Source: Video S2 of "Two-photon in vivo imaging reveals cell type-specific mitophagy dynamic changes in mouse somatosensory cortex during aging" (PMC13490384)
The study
The authors use two-photon imaging of the mitophagy reporter mt-Keima in awake, head-fixed male mice to study mitophagy in neurons and astrocytes of the somatosensory cortex in early-aged (2–3 months) and old-aged (18–20 months) animals.

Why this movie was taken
It is the example recording of neurons in old-aged wild-type mice; companion movies show early-aged neurons and astrocytes at both ages. mt-Keima is targeted to mitochondria and was delivered by rAAV under the neuronal SYN promoter. Red is mt-Keima emission excited at 800 nm, a wavelength chosen to favour the probe in acidic compartments (mitochondria delivered to lysosomes) over neutral ones. Single panel, one field in layer 2/3, seen through a cranial window. Images were acquired at about 1 Hz in series of 5 min and motion-corrected for analysis; the label says playback is 10x speed. No clock is printed. A scale bar is drawn, but its length is not given for the movie.

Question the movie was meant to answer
Where is the mt-Keima signal in cortical neurons of an old, awake mouse, and how does it behave over the recording?

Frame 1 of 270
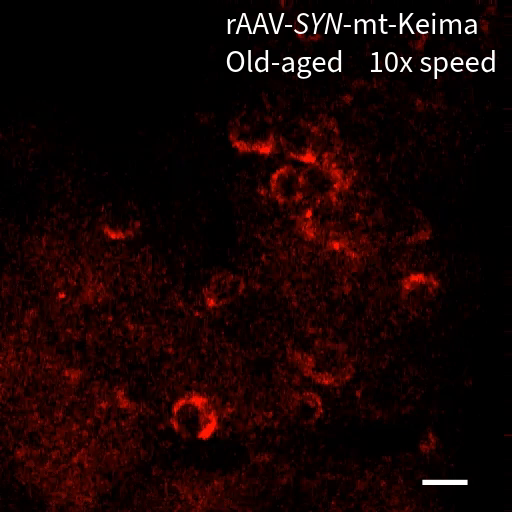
The system is a population of layer 2/3 cortical neurons in an old, awake mouse, whose mitochondria carry mt-Keima. These neurons depend on mitochondria for ATP and calcium buffering in the soma, dendrites and axons. They remove worn mitochondria by mitophagy: an autophagosome encloses the organelle and fuses with an acidic lysosome. Keima resists lysosomal proteases and its excitation shifts in acid, so 800 nm excitation favours mitochondria already delivered to lysosomes. In other work, mature degradative lysosomes concentrate in the soma, with fewer in distal processes [PMC8932522].

At the start, the strongest mt-Keima signal lies in the somata, as rings and crescents of perinuclear cytoplasm around dark nuclei, which mitochondria and lysosomes cannot enter. The signal is uneven: the brightest ring thickens on one side, and other somata show only an arc, probably where cytoplasm is thicker or the optical plane cuts the cell off-centre. Fainter grainy signal between somata probably comes from mitochondria in neurites, mixed with detector noise. The large dark areas may be vessels or poorly labelled tissue.

One excitation channel cannot separate high acidity from abundant probe. Lipofuscin could add bright spots too: in fixed mouse cortex, most neurons are autofluorescent by 18 months, and so are many glia [PMC10067636]. The recording will test whether this somatic pool holds steady or changes over its length.

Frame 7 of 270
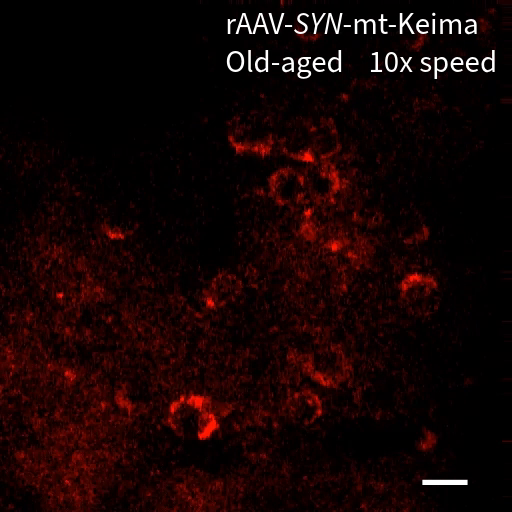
The neurons hold their somatic mt-Keima pool in place over these few frames, about two seconds, since each image is held for three frames and acquisition was near 1 Hz. The same perinuclear rings and crescents persist around the same nuclei, and the compact bright spots beside them stay put. That fits mitophagy as a slow process: in other work, enclosing a mitochondrion, fusing with a lysosome and acidifying take minutes to hours, so no turnover should be expected here.

What changes is how strongly several shells appear, and most go the same way. The close pair of neurons, the upper-left crescent and the brightest soma's thin lower rim all dim by roughly a fifth or more in one image, while a neuron in the upper cluster shows a clearer outline. A joint dip of separate cells within a second is probably a small movement of the awake brain, perhaps partly in depth, which in-plane motion correction cannot remove, rather than organelles moving or losing acidity. The thick side of the brightest ring barely changes, so it is more likely a real local accumulation of acidic or abundant probe.

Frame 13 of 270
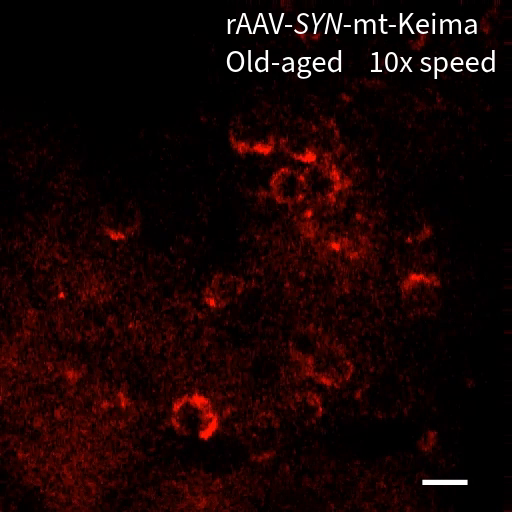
The neurons still hold their acid-favoured mt-Keima pool in place, with no visible delivery or loss of mitochondria over this short interval of about two seconds. The thick side of the brightest perinuclear ring and the small bright foci below the upper cluster and beside the dimmer somata keep their positions relative to neighbouring cells. In other work, axonal autophagosomes and lysosomes can travel around a micrometre per second during runs. These foci are therefore probably not in transit; they may be settled groups of lysosomes, edges of somata, or lipofuscin.

The shells that dimmed in the last interval come back together: the close pair brightens again, the upper-left crescent regains its sides, and the brightest ring's thin lower-left rim is easier to trace. A soma above the pair loses its faint outline. Recovery of several cells within two seconds is far too quick for lysosomes to refill or reacidify, so the earlier dip was probably a sampling effect of brain movement, not mitochondrial clearance.

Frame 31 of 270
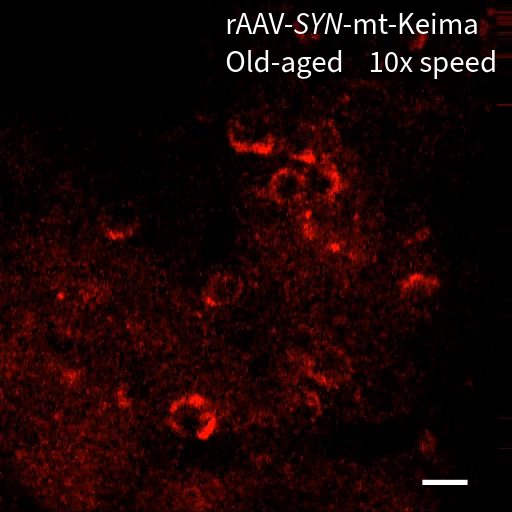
The neurons keep their acid-favoured mt-Keima pool around the nuclei, with no visible delivery or clearance of mitochondria over roughly six seconds. The brightest soma retains its thick lateral deposit and a second strong patch on top, and the isolated punctum far from any ringed soma stays put. Its persistence makes noise unlikely, but lysosomes and lipofuscin both remain possible.

The latest change is abrupt: in a single image the deposit below the close pair lengthens and brightens by about a third, and the pair's rims become fuller. The central soma and the lower-centre somata barely change in strength. Material could not accumulate in a lysosome cluster this quickly, and no focus is seen travelling into it. A brief brain movement, probably with the animal's own, fits better, since wider registration streaks appear at the field edge at the same moment and more of a fixed body would then enter the plane.

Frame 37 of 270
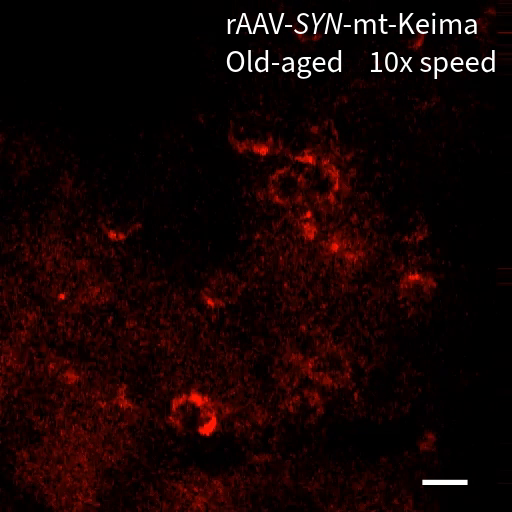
The neurons keep their compact acid-favoured deposits while the thinner perinuclear signal around them drops out of view, so there is still no sign of mitochondria being delivered or cleared. The central soma shows this best: its ring thins and then almost vanishes within about two seconds, but the focus at its lower-left edge remains. The upper-left crescent and the paired neurons' rims also dim, the neuron near the right edge loses about a quarter of its strength, and the brightest soma keeps its lateral and top patches but loses much of its thin lower rim. The deposit below the close pair instead stays as bright as when it lengthened at frame 31.

Lysosomes could not empty or lose acidity in step across separate cells this fast, so the tissue has probably moved further in depth, continuing the shift that began then. The surviving foci are probably dense or axially thick clusters of lysosomes holding mt-Keima, whereas the rims may be sparser lysosomes or weakly excited probe in neutral mitochondria. Lipofuscin in old somata could look equally compact and stable.

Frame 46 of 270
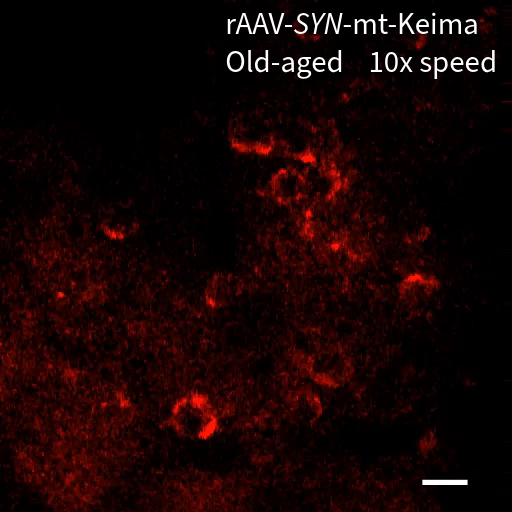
The neurons are keeping their acid-favoured mt-Keima pool, and most of the cells that had seemed to lose theirs now show it again within about three seconds. The neuron near the right edge and the right-hand rim of the close pair brighten, the left-hand one recovers too, and the brightest soma's lower and lower-left rim returns while its lateral and top deposits stay. In the lower centre, two neighbouring somata come back as thin perinuclear rings around dark nuclei, then thin to arcs along their lower and right sides. Lysosomes could hardly fill and empty this fast, so these returns strengthen the case that earlier fading was depth sampling rather than mitochondrial clearance.

The central soma lags behind: its rim is still faint above its persistent focus, so cells do not all re-enter the plane at once. The isolated punctum dims for one image and returns at the same site, as expected of a small, stationary body moving slightly out of focus; a lysosome or lipofuscin granule would both fit. Signal in single frames is therefore a poor measure of each neuron's mitophagic load.

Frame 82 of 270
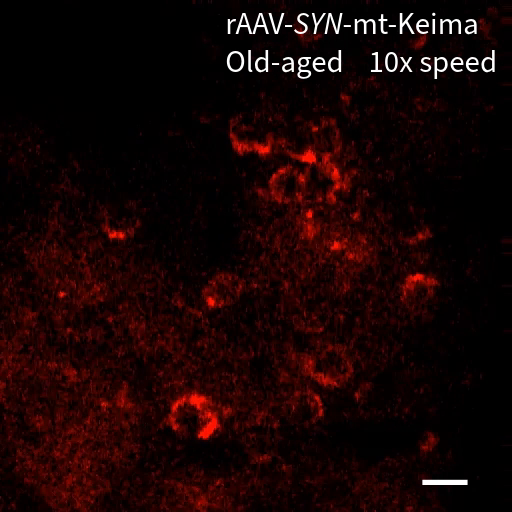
The neurons still hold their acid-favoured mt-Keima pool around the nucleus, with no visible delivery or clearance of mitochondria over about 12 seconds. The plane shifts once more and returns. Around frames 67 to 73 the elongated deposit below the close pair brightens while the central soma's ring and the neuron near the right edge dim, with wider registration streaks, much as at frame 37. By frame 79 this has reversed. The central soma's ring, faintest at frame 76, is nearly complete at the end above a focus that persists throughout, and one soma above the close pair shows a faint ring. The same combination coming and going in separate cells is what a repeated depth shift would produce.

The brightest soma keeps its lateral and top deposits, with its thin lower rim still incomplete, so its pool remains lopsided within one cell. In other work, dynein carries lysosomes toward the centrosome and Golgi, so such deposits may be perinuclear lysosome clusters; lipofuscin could look the same. The isolated punctum also stays put, giving no hint of organelle transport.

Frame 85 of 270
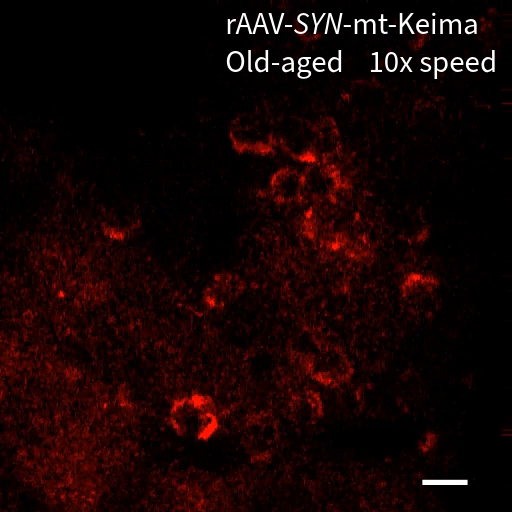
The neurons keep their acid-favoured mt-Keima pool in place across the single image step, about one second, that separates these views. Most shells lose some strength together: the central soma's ring breaks up, both neurons of the close pair dim so that their nuclei look clearer, and the neuron near the right edge loses the lower rim it had just gained. One cell goes the other way: a faint outline of another soma emerges below the smaller lower-centre neuron, to the right of the brightest soma. A small movement of the awake brain, partly in depth, fits this better than mitochondria being cleared or acidified within a second.

The dense deposits survive: the brightest soma's lateral and top patches, the central soma's edge focus, and the isolated punctum. A cell that shows only when the plane moves also means that some neurons here carry a pool too sparse or too deep to be counted in most images.

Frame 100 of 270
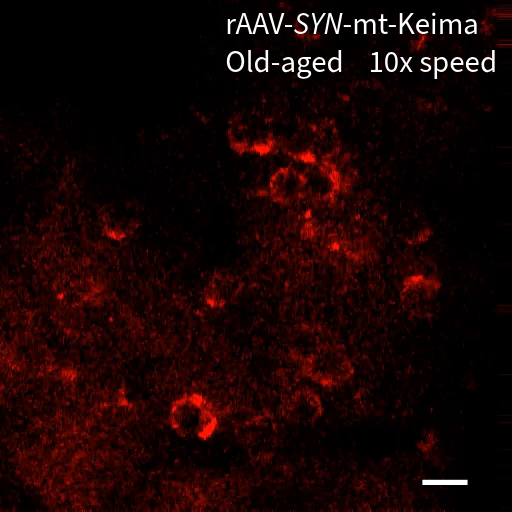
The neurons still hold their acid-favoured mt-Keima pool around the nucleus, and nothing here looks like mitochondria being delivered to lysosomes or cleared. For four images, about four seconds, the central soma's ring fills in above its persistent focus, and the two lower-centre neurons show clear rings. The smaller lower-centre neuron then fades at frame 97 and the central soma one image later, while the right-hand neuron of the close pair gains a stronger outer arc. Wider registration streaks at the field edge coincide with this last step, so the awake brain probably moved sideways and in depth together.

The isolated punctum dims at its fixed site as hazier patches near it and left of the brightest soma strengthen, again as a depth shift would produce. Those patches are probably out-of-focus somata or dense neurites. The brightest soma's lateral and top deposits persist and its thin rim changes little, consistent with thick lysosome clusters or lipofuscin.

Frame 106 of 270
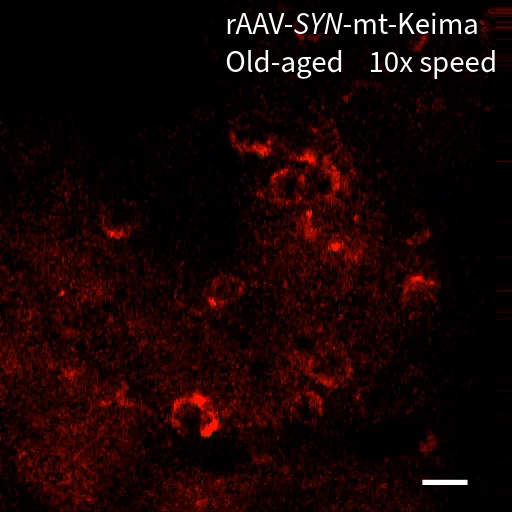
The neurons keep their acid-favoured mt-Keima pool, and the shift that began in the last note deepens rather than reverses over these two seconds. The brightest soma's lower rim opens while signal spreads between its top and lateral deposits, and the central soma stays subdued above its fixed focus. The elongated deposit below the close pair remains somewhat fuller than before the shift. This partly repeats frames 37 and 73, with the streaks still wide, so the awake brain probably returns to a similar depth when it moves. Lysosomal delivery or clearance would be unlikely to recur in the same cells and the same combination.

The lower-centre neurons are again exceptions, ending with clearer rims. The hazy patch beside the isolated punctum fades and the punctum itself weakens at its fixed site, so the two are probably separate structures that do not share a focus: the patch an out-of-focus soma or neuropil, the punctum a lysosome or lipofuscin granule. The brightest soma's lateral and top deposits persist.

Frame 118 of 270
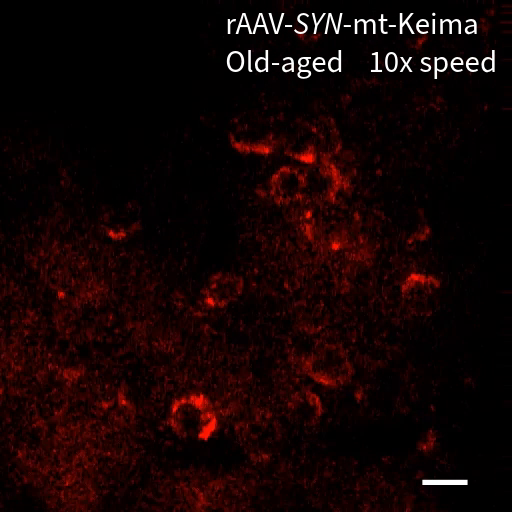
The neurons keep their acid-favoured mt-Keima pool in place over these four images, with no mitochondria visibly delivered to lysosomes or cleared. The last shift ends first: by frame 109 the central soma's ring is back, the elongated deposit below the close pair thins, and the haze beside the isolated punctum is faint. The brightest soma's thin lower-left rim then closes further around its nucleus while its lateral and top deposits persist. Around frame 115 the faint soma seen to the right of the brightest one at frame 85 shows its outline again at the same place, as a fixed cell near the edge of focus would.

At the end most of the field dims slightly together, including neuropil, the upper-left crescent and the larger lower-centre soma. A drop shared by unrelated cells and the tissue between them is an optical change, not a loss of acidity in any one neuron. The isolated punctum stays put, unlike an organelle in sustained transport, but a resting lysosome and a lipofuscin granule remain equally possible.

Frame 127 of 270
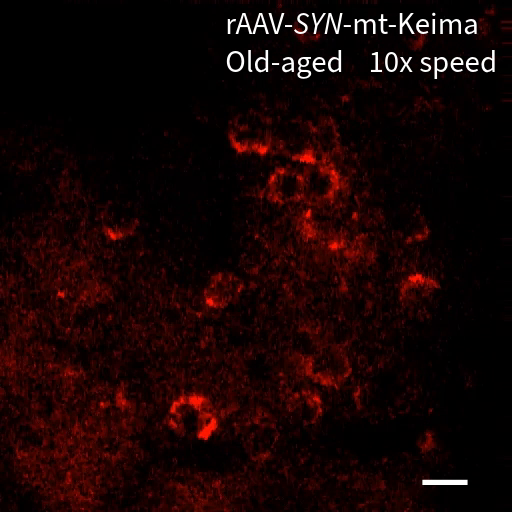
The neurons still hold their acid-favoured mt-Keima pool around the nucleus, with no visible delivery of mitochondria to lysosomes or clearance, and the slight general dimming of the last interval recovers within about three seconds. The right-hand neuron of the close pair shows a nearly closed ring by about frame 124. Then, in one image, the central soma's shell becomes fuller, its edge focus is strong, and the smaller lower-centre neuron shows a clear ring. A faint ring also becomes clear just right of the brightest soma, where an outline had shown at frames 85 and 115. A third sighting at one site makes it probable that a dim neuron there carries a sparse or out-of-focus perinuclear pool that is easily missed.

The brightest soma's thin rim is little changed, so the central soma's gain is not matched by a loss there. Faint signal inside the central soma's ring may be cytoplasm above or below its nucleus. The brightest soma's lateral and top deposits, the central soma's edge focus and the isolated punctum all persist, as stationary lysosomes or lipofuscin would.

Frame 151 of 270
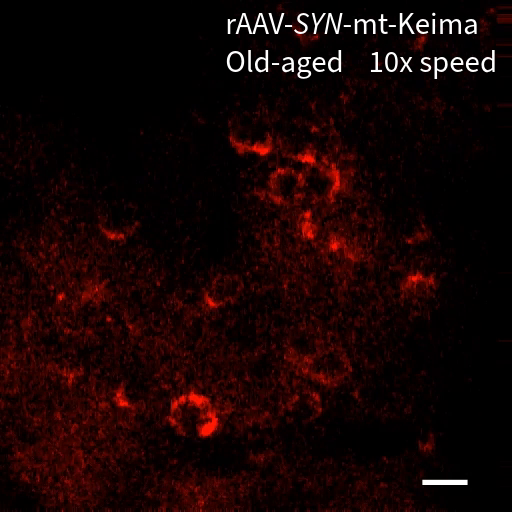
The neurons hold their acid-favoured mt-Keima pool for about six seconds, then several change together within two, again without visible delivery or clearance of mitochondria. The elongated deposit below the close pair brightens by about half, the haze beside the isolated punctum returns, and the top of the brightest soma strengthens. Over the same two images the central soma thins to a faint rim with its lower-left deposit, the lower-centre neurons fade, and the neuron near the right edge dims.

This closely repeats frame 37, again with wider registration streaks, so the brain has probably returned to a similar depth during another movement. A recurring pattern across separate cells is hard to explain by lysosomes acidifying or emptying.

The patch left of the brightest soma sharpens into a compact, bent deposit, so it may be the edge of a soma with clustered lysosomes or lipofuscin rather than diffuse neurites. The dim neuron right of the brightest soma has dropped out, as expected of a sparse shell leaving focus.

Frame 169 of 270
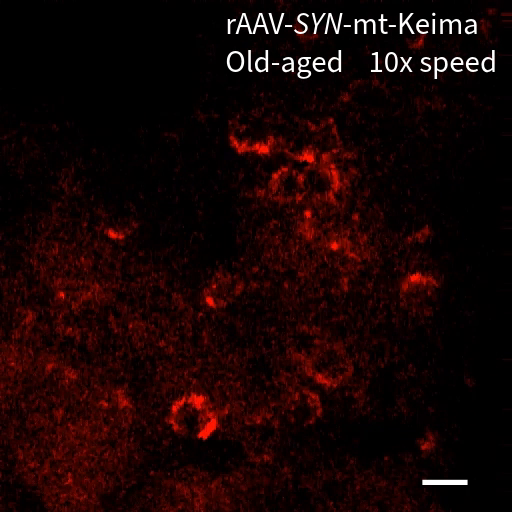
The neurons keep their acid-favoured mt-Keima pool in place over about six seconds, with no visible delivery or clearance of mitochondria. The shift of the last note goes further before it relaxes. At frame 154 the neuron near the right edge, the left-hand neuron of the close pair and the central soma's focus are all weakest, the brightest soma's lower rim opens, and by frame 157 signal bridges its top and lateral deposits. The rims then return over the next three or four seconds, and the central soma ends with its ring and focus clear.

The elongated deposit below the close pair stays thick until about frame 160, then thins unevenly to a sharp point at its upper end above weak haze, while the neighbouring focus stays bright. This supports fixed dense bodies, lysosome clusters or lipofuscin, beside sparser cytoplasm that enters and leaves the plane. Lysosomes streaming away is less likely, since no focus visibly leaves the site. The patch left of the brightest soma also softens gradually into haze. All this fits the brain settling back to its earlier depth better than loss and recovery of acidity.

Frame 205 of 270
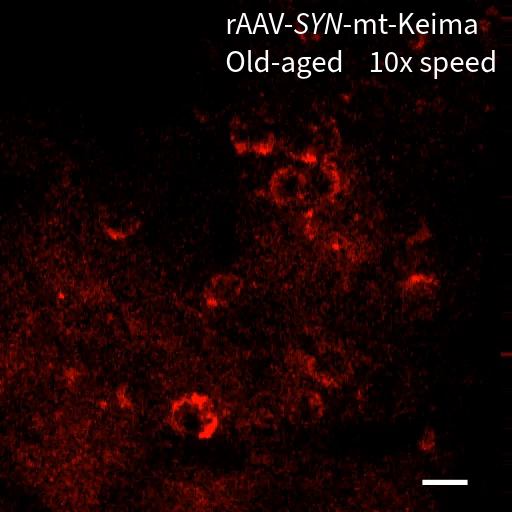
The neurons keep their acid-favoured mt-Keima pool in place for another 12 seconds or so, with no visible delivery of mitochondria to lysosomes or clearance. The elongated deposit below the close pair, which had thinned to a point by frame 169, is full again at the same site by about frame 181, then thins once more from about frame 190. This reversal supports its thinning as a depth effect rather than lysosomes dispersing.

The upper-left neuron's crescent widens into a cup, clearest around frame 187, and the central soma's ring stays visible above its focus. The larger lower-centre soma shows a thin clear outline around its nucleus near frame 199 that breaks up by the end.

In the brightest soma, signal increasingly bridges the top and lateral deposits, and its lower rim is briefly fuller around frames 196 to 202. The two deposits may therefore belong to one curved perinuclear cluster, probably lysosomes with possible lipofuscin, rather than two separate stores. The isolated punctum stays fixed.

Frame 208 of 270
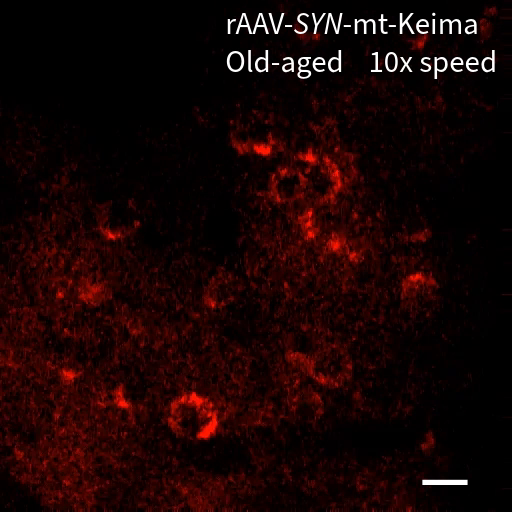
The neurons switch abruptly to a different optical section of the same acid-favoured mt-Keima pool, in one image step of about a second and with no visible delivery or clearance of mitochondria. The brightest soma's lower-left and lower rim fills in around its nucleus while its top deposit narrows, and the central soma's rim and focus both dim by about a quarter. The haze beside the isolated punctum strengthens to its brightest so far as the punctum itself weakens in place, and the deposit below the close pair thickens. Much of this combination appeared at frame 151, so the awake brain has probably moved back to a nearby depth. The match is not exact, since the brightest soma's lower rim fills here but did not then, and the lower-centre neurons change little.

The patch left of the brightest soma is again compact and bent. That shape recurs at one site, so it probably marks a soma edge with clustered lysosomes or lipofuscin. The brightest soma's lateral deposit stays thick throughout, again the most depth-tolerant part of its pool.

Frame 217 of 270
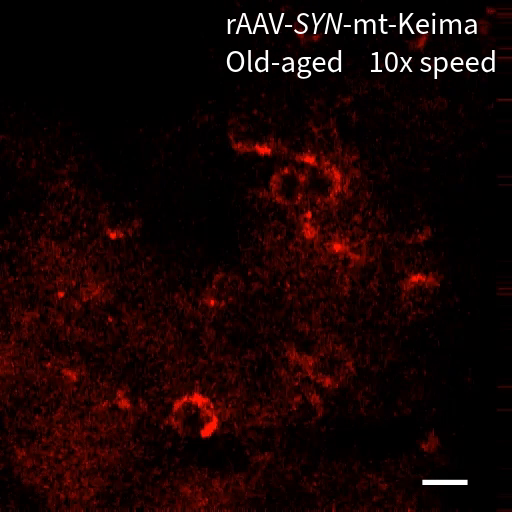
The neurons only partly return toward their earlier optical section over these three seconds, with no visible delivery of mitochondria to lysosomes or clearance. The haze beside the isolated punctum drops back by about a fifth in the first image and then stays stronger than usual, while the punctum sharpens in place. The deposit below the close pair remains thick. The central soma's edge focus recovers and then dims again, and its ring is faint at the end. The brightest soma's lower-left rim opens, while its top and lateral deposits again join into one band. That bridging also appeared in the shift around frame 157, and it supports a single curved lysosome cluster, possibly with lipofuscin, cut at different depths.

Streaks at the field edge widen at frame 217 as the lower-centre rings loosen, so the brain is probably still moving or settling; clearance in several cells at once is less likely.

A tiny punctum below the haze is clear at frames 214 and 217. It has been visible at this site at many earlier moments, flickering with focus and noise, so it is a second fixed body rather than a newly acidified organelle.

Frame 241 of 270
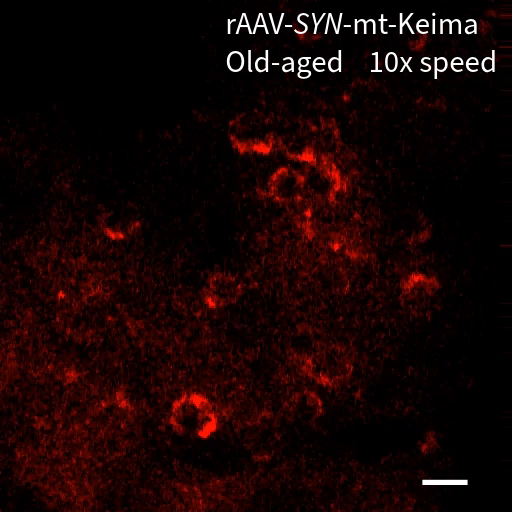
The neurons keep their acid-favoured mt-Keima pool in place for about eight seconds more, with no visible delivery of mitochondria to lysosomes or clearance. Recovery from the last shift is slow and uneven. The central soma's ring stays faint above its fixed focus until about frame 238 and is full again at frame 241, the neuron near the right edge stays subdued until about frame 226 and then brightens, and the upper-left crescent shows its cup again by the end. Gradual recovery over several seconds suggests the brain settles to its former depth rather than snapping back.

Below the close pair, the elongated deposit fluctuates: it is thick for much of the time but thins at frame 235, returns, and thins again to a sharp upper point at frame 241. It did this by frame 169 and recovered, so a dense body, lysosome cluster or lipofuscin, beside sparser cytoplasm remains the best reading.

The brightest soma's top and lateral deposits persist. The tiny punctum below the haze is still at its site and clear at frame 241, and the isolated punctum stays fixed, so neither gives evidence of new acidification or transport.

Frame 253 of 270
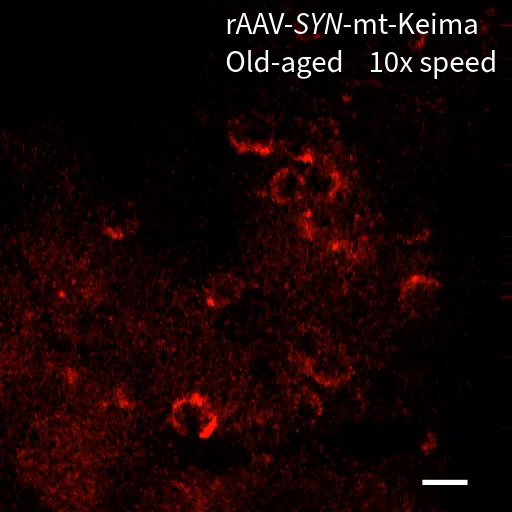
The neurons keep their acid-favoured mt-Keima pool around the nucleus for about four more seconds, with no visible delivery of mitochondria to lysosomes or clearance. The elongated deposit below the close pair, thinned to a point at frame 241, thickens at the same site by about frame 247 and partly thins again by frame 253. A further recovery makes lysosome dispersal still less likely than a depth shift around a fixed body, whether a lysosome cluster or lipofuscin.

The central soma's ring weakens again. The upper-left cup shrinks, returns by frame 250 and shrinks once more. In the brightest soma, signal bridges the top and lateral deposits at frame 250, then the lateral deposit ends as a slightly weaker slanted band with a smaller top patch, so even this dense pool is not wholly insensitive to depth, though both parts persist. The central soma's focus and the isolated punctum stay fixed, without sustained organelle transport.

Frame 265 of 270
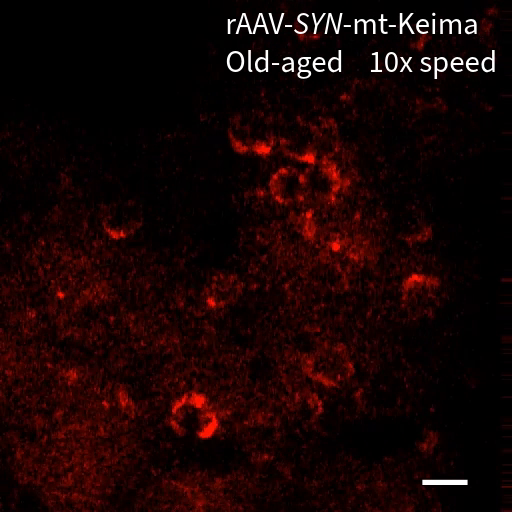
The neurons reach nearly the end of the recording with their acid-favoured mt-Keima pool still perinuclear, and I see no delivery of mitochondria to lysosomes or clearance. The brightest soma's lateral deposit, a narrow slanted band at frame 253, is broad again, so that narrowing was probably depth sampling rather than loss of material. The upper-left cup opens, shrinks by about frame 262 and reopens one image later, too quick and reversible for lysosomal turnover. The right-hand neuron of the close pair ends with a fuller ring, the larger lower-centre soma does too, its smaller neighbour brightens as a right-hand arc, and the neuron near the right edge strengthens.

The central soma's focus, the deposits below the pair and the isolated punctum have kept their sites for nearly 90 seconds, if each new image is about a second. Long-lived somatic lysosomes holding Keima would do this, but so would lipofuscin. This stability shows where the pool resides, not how fast mitophagy proceeds.

